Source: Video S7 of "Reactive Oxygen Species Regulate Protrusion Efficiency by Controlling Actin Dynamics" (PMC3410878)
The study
The authors treat PtK1 cells, an epithelial line from marsupial kidney, with hydrogen peroxide and examine how the cell edge and its actin network behave. Some cells also receive blebbistatin, an inhibitor of the nonmuscle myosin II ATPase.

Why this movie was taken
It shows a cell given blebbistatin (50 µM, 30 min) without hydrogen peroxide, for comparison with untreated cells and with cells given both. The cell was injected with X-rhodamine-labelled actin, then kept in low serum for about 3 h. In fluorescent speckle microscopy, the labelled actin appears as small bright speckles whose movement and brightness are used to follow actin filaments. Single greyscale panel, spinning-disk confocal, 60X (X1.5) objective. One frame every 10 s for 5 min (30 frames). No clock or scale bar is visible in the supplied frames, and the pixel size is not stated.

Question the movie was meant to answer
With myosin II inhibited, how do actin speckles move at the cell edge and further inside the cell?

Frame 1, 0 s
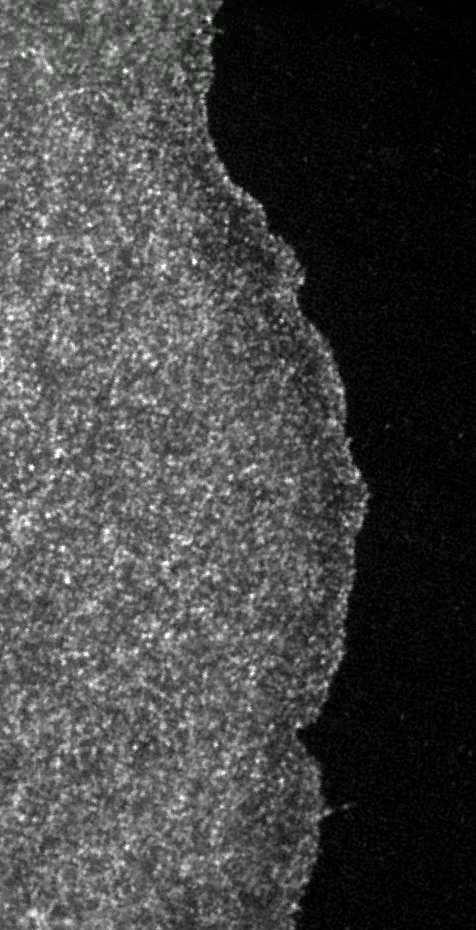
The PtK1 cell is spread with a free edge, where two linked actin systems normally work. In the lamellipodium, filaments assemble against the membrane, and as the membrane resists, the network slides backward and largely disassembles within a few micrometres. Behind it, the lamella's longer-lived network moves inward more slowly, pulled by myosin II, which also gathers filaments into arcs and bundles. Each speckle marks a filament patch that happened to take up more X-rhodamine actin, so its motion reports flow, and its appearance or loss reports assembly or disassembly. Blebbistatin holds myosin II in a state that binds actin weakly, so the movie asks which motion survives without that pull. In fibroblasts, beads carried back by the lamellipodium are barely slowed by this blebbistatin dose [PMC5299216], and Rho-kinase inhibition stops lamellar flow while sparing the lamellipodium [PMC2535565].

At this moment the actin forms a fine, nearly isotropic speckled meshwork deep into the cell, with no prominent stress fibres and only a faint curved filament bundle in the interior. That fits lost contractile bundling, though low serum and sparse labelling could contribute. A thin actin-rich rim follows the margin, with a sparser zone behind it in places, probably a narrow lamellipodium. The edge is gently lobed and notched, with one thin spike, a filopodium or retraction fibre. Flow cannot be judged yet.

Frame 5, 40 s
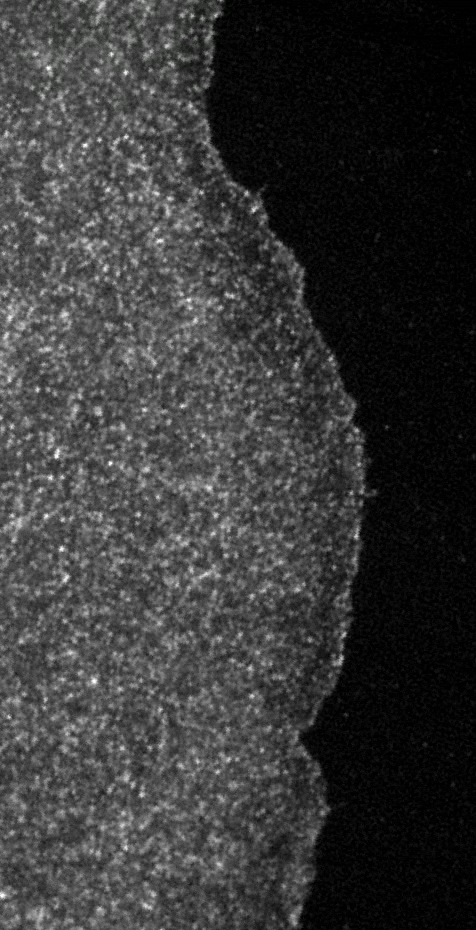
The cell keeps extending its edge while two actin systems behind it behave differently, as expected if polymerisation at the membrane continues without much myosin II pull. In the outermost strip, the speckle pattern slides inward by about half a speckle width every 10 s, then slows steeply within four to six speckle widths of the margin. This retrograde flow is probably driven by filaments growing against the membrane. The central lobe broadens as the margin beside its former tip moves outward and fills a shallow indentation, while the deeper notch stays nearly put. The advance is small and patchy, so some of it may be ordinary edge fluctuation. The lower spike fades and shortens as the adjacent lobe edges forward, and a tiny new spike appears at the central lobe.

Deep in the cell, the network drifts inward at only about a tenth of the rim's speed, and a few of the brightest speckles hold almost the same positions for the whole 40 s. Most fainter speckles change identity between frames, probably through filament turnover, with noise and focus contributing. The faint interior arc is no longer distinct.

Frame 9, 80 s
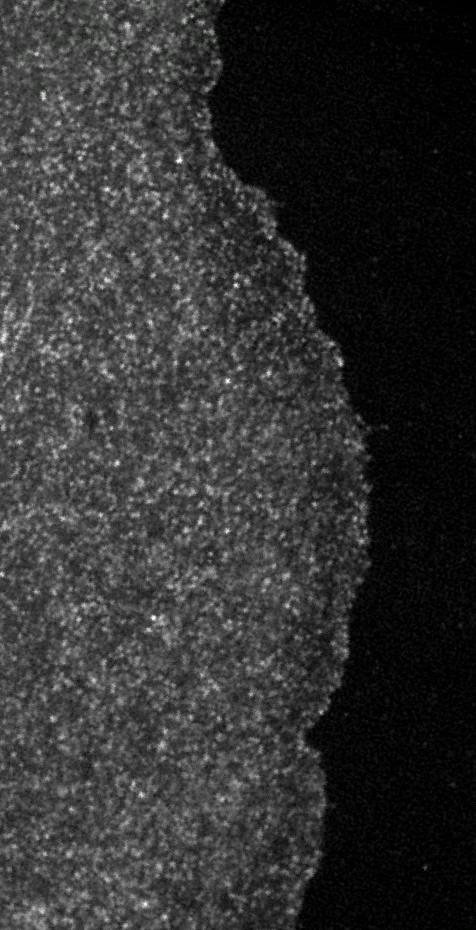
The cell continues to push its margin out slowly while rim actin still slides inward and the interior network stays nearly still. Assembly at the membrane must therefore supply both the outward advance and the larger backward flow. The central lobe gains more ground, the margin flanking it toward the concave stretch advances in small scallops, and the deep notch, nearly stationary earlier, becomes shallower as its neighbouring shoulder fills out. The small spike on the central lobe is no longer distinct by 80 s. A second spike, a stub from about 50 s, reaches further out by 80 s as a thin straight process, as a growing filopodium would; the advancing edge may have absorbed the first.

Several bright interior speckles hold position for 10 to 20 s, strengthening the case for little inward flow there. A short straight filament segment also stays in place until about 60 s, then is lost without visible drift, suggesting local disassembly or a focus change. Fine streaks persist deep in the cell, so some bundling remains, perhaps from crosslinkers or residual myosin activity.

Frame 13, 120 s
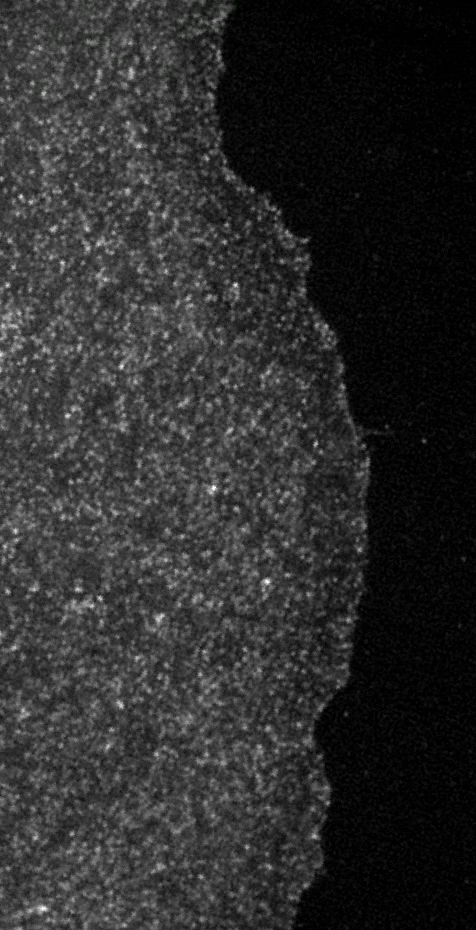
The cell keeps protruding, but growth has shifted along its margin: the central lobe's outermost front nearly stalls while the concave stretch, the shoulder beside it and the flank above the deep notch move outward. The notch also broadens and shifts outward, smoothing the edge. Assembly is probably starting and stopping locally, though membrane tension could also even out the contour. Retrograde flow continues in the rim at a similar or slightly higher speed, so a stalled front need not mean that assembly there has stopped; it may be balanced by the backward slide. The persisting spike lengthens further, as a growing filopodium would.

A bright speckle pair in the sparse zone behind the shoulder stays in place for 40 s, and an interior cluster also holds position. A speckle behind the central lobe is present by 100 s and remains there at 120 s, while one near the concave margin is stationary until 100 s, then lost. These actin patches appear and vanish with little inward travel, consistent with turnover without strong myosin II pull, even quite close behind the flowing rim. The deep streaks become less distinct, through bundle loss or focus.

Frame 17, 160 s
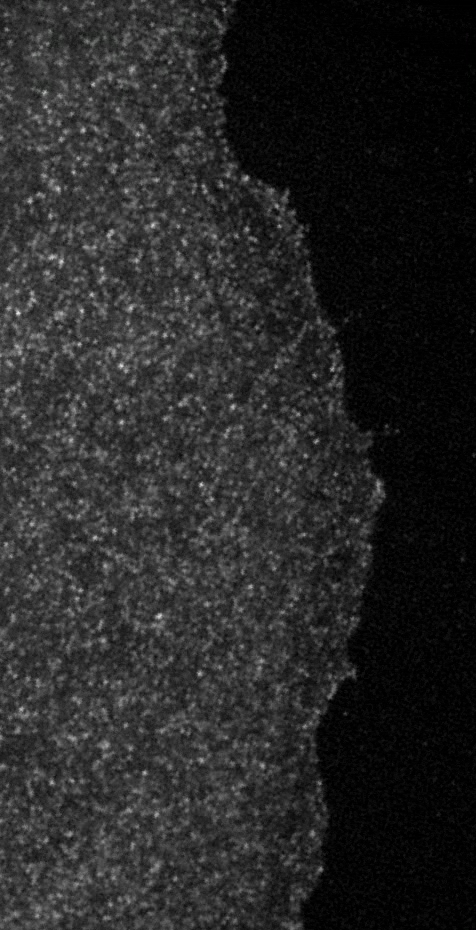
The cell protrudes more strongly in discrete spots along its margin, while the network well behind still shows little inward drift. The shoulder beside the concave stretch and the central lobe's front gain most ground; the shoulder pushes out into a squarer corner. On the lobe, a small point grows from about 140 s and carries a dense actin rim by 150 s, consistent with a local burst of assembly. Rim speckles slide inward as fast as at any time so far, which also fits brisk assembly. The corner above the notch sharpens, whereas the margin just below the notch draws back and loses a small bump, the clearest local retraction up to now, so loss can still outrun assembly without strong myosin II pull.

A thin straight bundle is visible by 150 s, running obliquely inward from the edge near a small new spike. It may be the root of a filopodium, which crosslinkers could bundle without myosin II, but it could also have moved into focus. The older spike persists as the margin advances around its base.

An interior cluster and a patch not far behind the central lobe's edge both hold position for all 40 s, bringing the slow network close to the margin. Brighter speckles nearby dim or vanish without a traceable path, so turnover continues.

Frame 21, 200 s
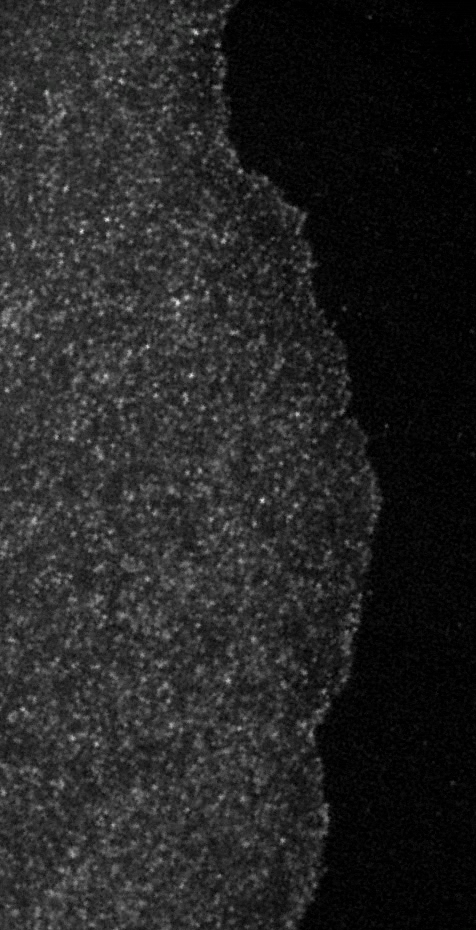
The cell largely stops gaining ground until about 190 s and instead reshapes its margin. Rim actin still slides inward, at about the same speed, so the pause is not an arrest of flow: assembly now roughly balances the backward slide. The squared shoulder becomes a sharper point: its tip edges outward while the margin on its concave side gives way slightly. The central lobe's point makes almost no further advance and loses its dense rim by 200 s, so the assembly burst inferred earlier was brief. The corner above the notch rounds back by 190 to 200 s, probably through local filament loss or membrane tension, while the notch base holds.

The older spike is clear until about 180 s, then fades to a faint short remnant, suggesting filopodial disassembly, retraction or movement out of focus. The bright speck beyond it lay there before the spike grew, so it is probably debris on the coverslip rather than actin. The oblique bundle fades by 180 s, so it was either short-lived or only briefly in focus.

A bright interior cluster appears by 190 s and stays put at 200 s, and a deeper one remains in roughly the same place throughout. Both fit turnover with little inward transport, though the newer cluster is followed for only 10 s.

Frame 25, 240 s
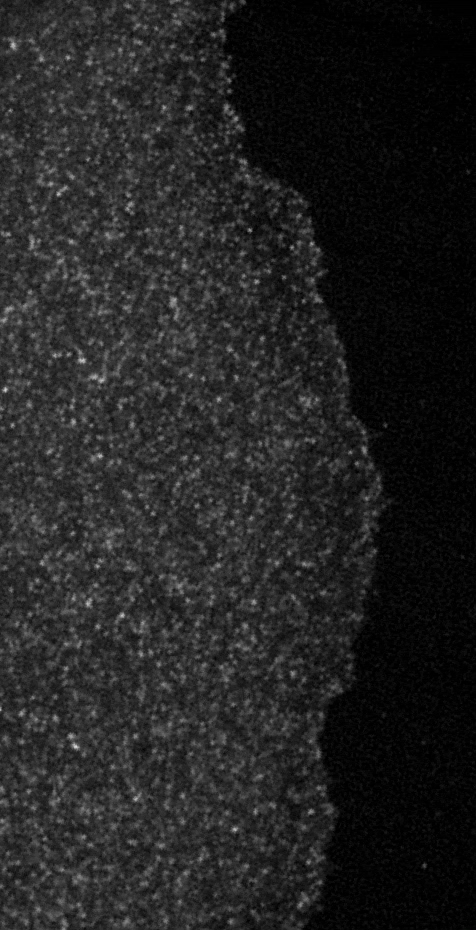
The cell protrudes again along nearly its whole margin, gaining more ground than in any earlier 40 s. The sharp point of the shoulder broadens into a rounded front by 220 s as its outer flank and the adjoining concave margin move outward. A denser speckled rim lines this stretch at 220 s, with sparser actin behind it, consistent with renewed assembly in a narrow lamellipodium. Rim speckles meanwhile slide inward no faster, perhaps slightly slower, so more of the new filament length now goes into advance. Below the notch, a small bulge forms by 220 s and persists. The corner above the notch sharpens again while the lobe flank above it advances. The central lobe's front moves out a little by 220 to 230 s and then stalls, but a tiny spike emerges from its tip by 230 to 240 s, probably a new filopodium.

The interior cluster noted at 190 s is still present, shifting only about one speckle width inward, so very slow drift continues. Two others near the notch keep their places from 210 to 240 s while changing brightness, and a bright speckle between them fades without travelling. This strengthens the case for turnover with little transport in the lamella.

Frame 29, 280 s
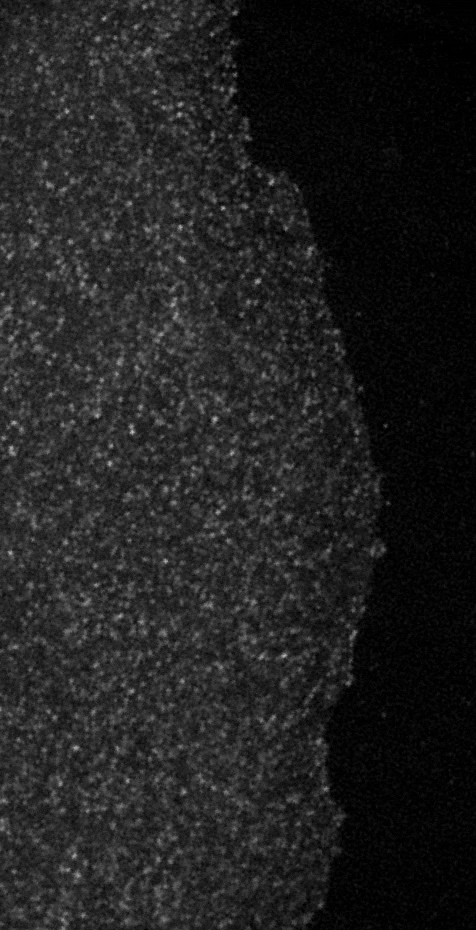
The cell keeps extending where its margin was indented, while the deeper network still barely moves and the rim still flows inward. The concave stretch beyond the shoulder and the bulge below the notch gain most ground. Between shoulder and central lobe the flank becomes almost smooth by 270 to 280 s, although the shoulder still meets the concave stretch at a step. The shoulder's upper corner recedes slightly and the main lobe front nearly stalls, though a small actin-rich knob forms on it by 270 to 280 s. Local assembly, with membrane tension evening out the contour, would explain this without myosin II pull.

By 280 s thin oblique filament bundles stand out behind the corner above the notch. As with the earlier bundle, crosslinkers may have gathered them locally, or they may have come into focus.

A cluster behind the shoulder persists for all 40 s, shifting in shape but not measurably inward, and a speckle nearer the edge recurs at the same site. Another cluster disappears after 250 s without a traceable path, again favouring turnover over transport. Edge flow has therefore continued in blebbistatin, beside a lamella that hardly flows.

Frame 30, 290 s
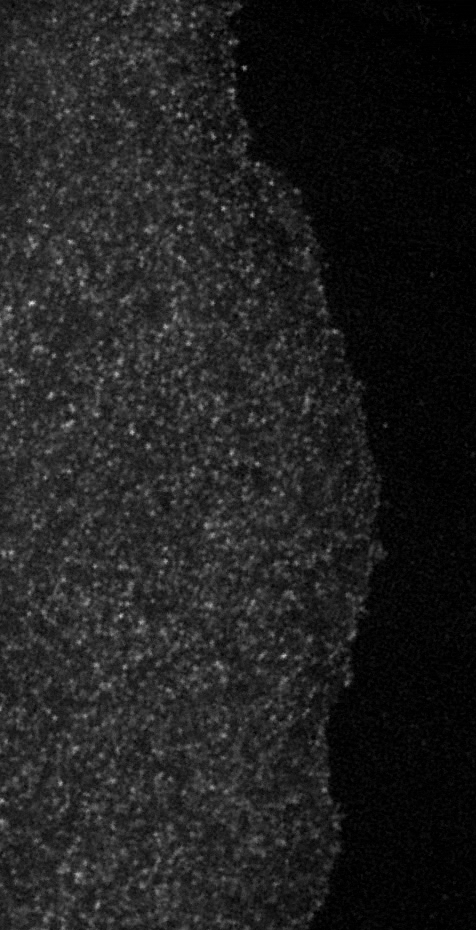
The cell makes little net change in these last 10 s. Rim actin still slides inward, so the edge is probably held by assembly that balances this flow, while the interior actin stays in place. The margin holds its outline along the notch and the main lobe front, and the actin-rich knob on that lobe keeps its site but becomes fainter and more ragged, perhaps as its filaments start to disassemble. The oblique bundles above the notch are already more broken up into spots.

Deep in the cell, a bright speckle pair and another cluster nearer the edge keep their positions. A neighbouring speckle dims in place and others brighten or disappear without a visible path, consistent with local filament turnover, though noise and focus also contribute.

Slow lamellar flow moves speckles by far less than their own width in 10 s, so the case for weak transport rests mainly on averaging over the whole network and on the longer-lived clusters. One of these, behind the shoulder since 190 s, has shifted only about one speckle width inward in 100 s; at the rim's speed it would have moved about five.

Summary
In this system, polymerisation at the membrane drives the edge outward and the rim network backward, while myosin II normally pulls the deeper actin network inward. With myosin II inhibited, the PtK1 cell kept its fine speckled meshwork and protruded slowly and unevenly, while actin flowed inward only in a narrow strip at the margin. From 0 to 80 s the central lobe broadened. By 120 s its front had nearly stalled, and growth moved to the concave stretch, its shoulder and the notch. A brief actin-rich point grew on the lobe at 140 to 160 s, while the margin below the notch drew back; the point lost its dense rim by 200 s, and advance paused from about 160 to 190 s. From 200 to 240 s nearly the whole margin advanced, and by 280 s the flank between shoulder and lobe was almost smooth. By 290 s the margin lay further out everywhere, about twice as far at the shoulder and concave stretch as at the lobe front. Bright interior clusters mostly held position for 10 to 40 s, one for 100 s, while other speckles appeared or vanished, consistent with local turnover. Overall dimming is probably photobleaching, so speckle loss alone does not prove disassembly.

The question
The movie gives a clear answer for this cell. At the edge, actin speckles move inward by about half a speckle width every 10 s throughout, two to three times faster than the edge advances on average, so most new filament length goes into retrograde flow. The flow falls steeply within four to six speckle widths of the margin. Further inside, the network drifts inward at less than a tenth of the rim's speed, after allowing for slight stage drift. In the untreated cell (Video S4), flow at the rim has nearly the same speed per frame but continues far into the cell, still at about half that speed where the blebbistatin cell is almost still. This fits lamellar flow that needs myosin II and edge flow that does not, as in fibroblasts, where this dose barely slows beads carried back by the lamellipodium [PMC5299216]. Only one cell per condition was compared, clusters may be unusually anchored, and absolute speeds need a pixel size.

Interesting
1. Protrusion moves from the lobe front to indented stretches (120 s, 200 to 280 s), partly smoothing the margin. Membrane tension or local switching of Arp2/3 activity could cause this. I am moderately sure of the pattern and unsure of the cause. Edge kymographs with an Arp2/3 marker, with tension changed osmotically, would help separate them.

2. The cell still forms thin spikes and transient straight bundles near the edge (150 to 180 s, and above the notch at 280 s). Fascin or formins may build them without myosin II, but retraction fibres and focus changes remain possible. Confidence is low to moderate. Tagged fascin, formin inhibition and z-stacks would test this.

3. Fast rim flow stops abruptly against a nearly still interior, where some clusters stay in place while their neighbours change. Rim filaments may disassemble at that boundary, or adhesions may hold the inner network. I am sure of the boundary and unsure of its cause. Imaging speckles with paxillin by TIRF, at shorter intervals and with bleaching correction, would show whether it lies on a row of adhesions.

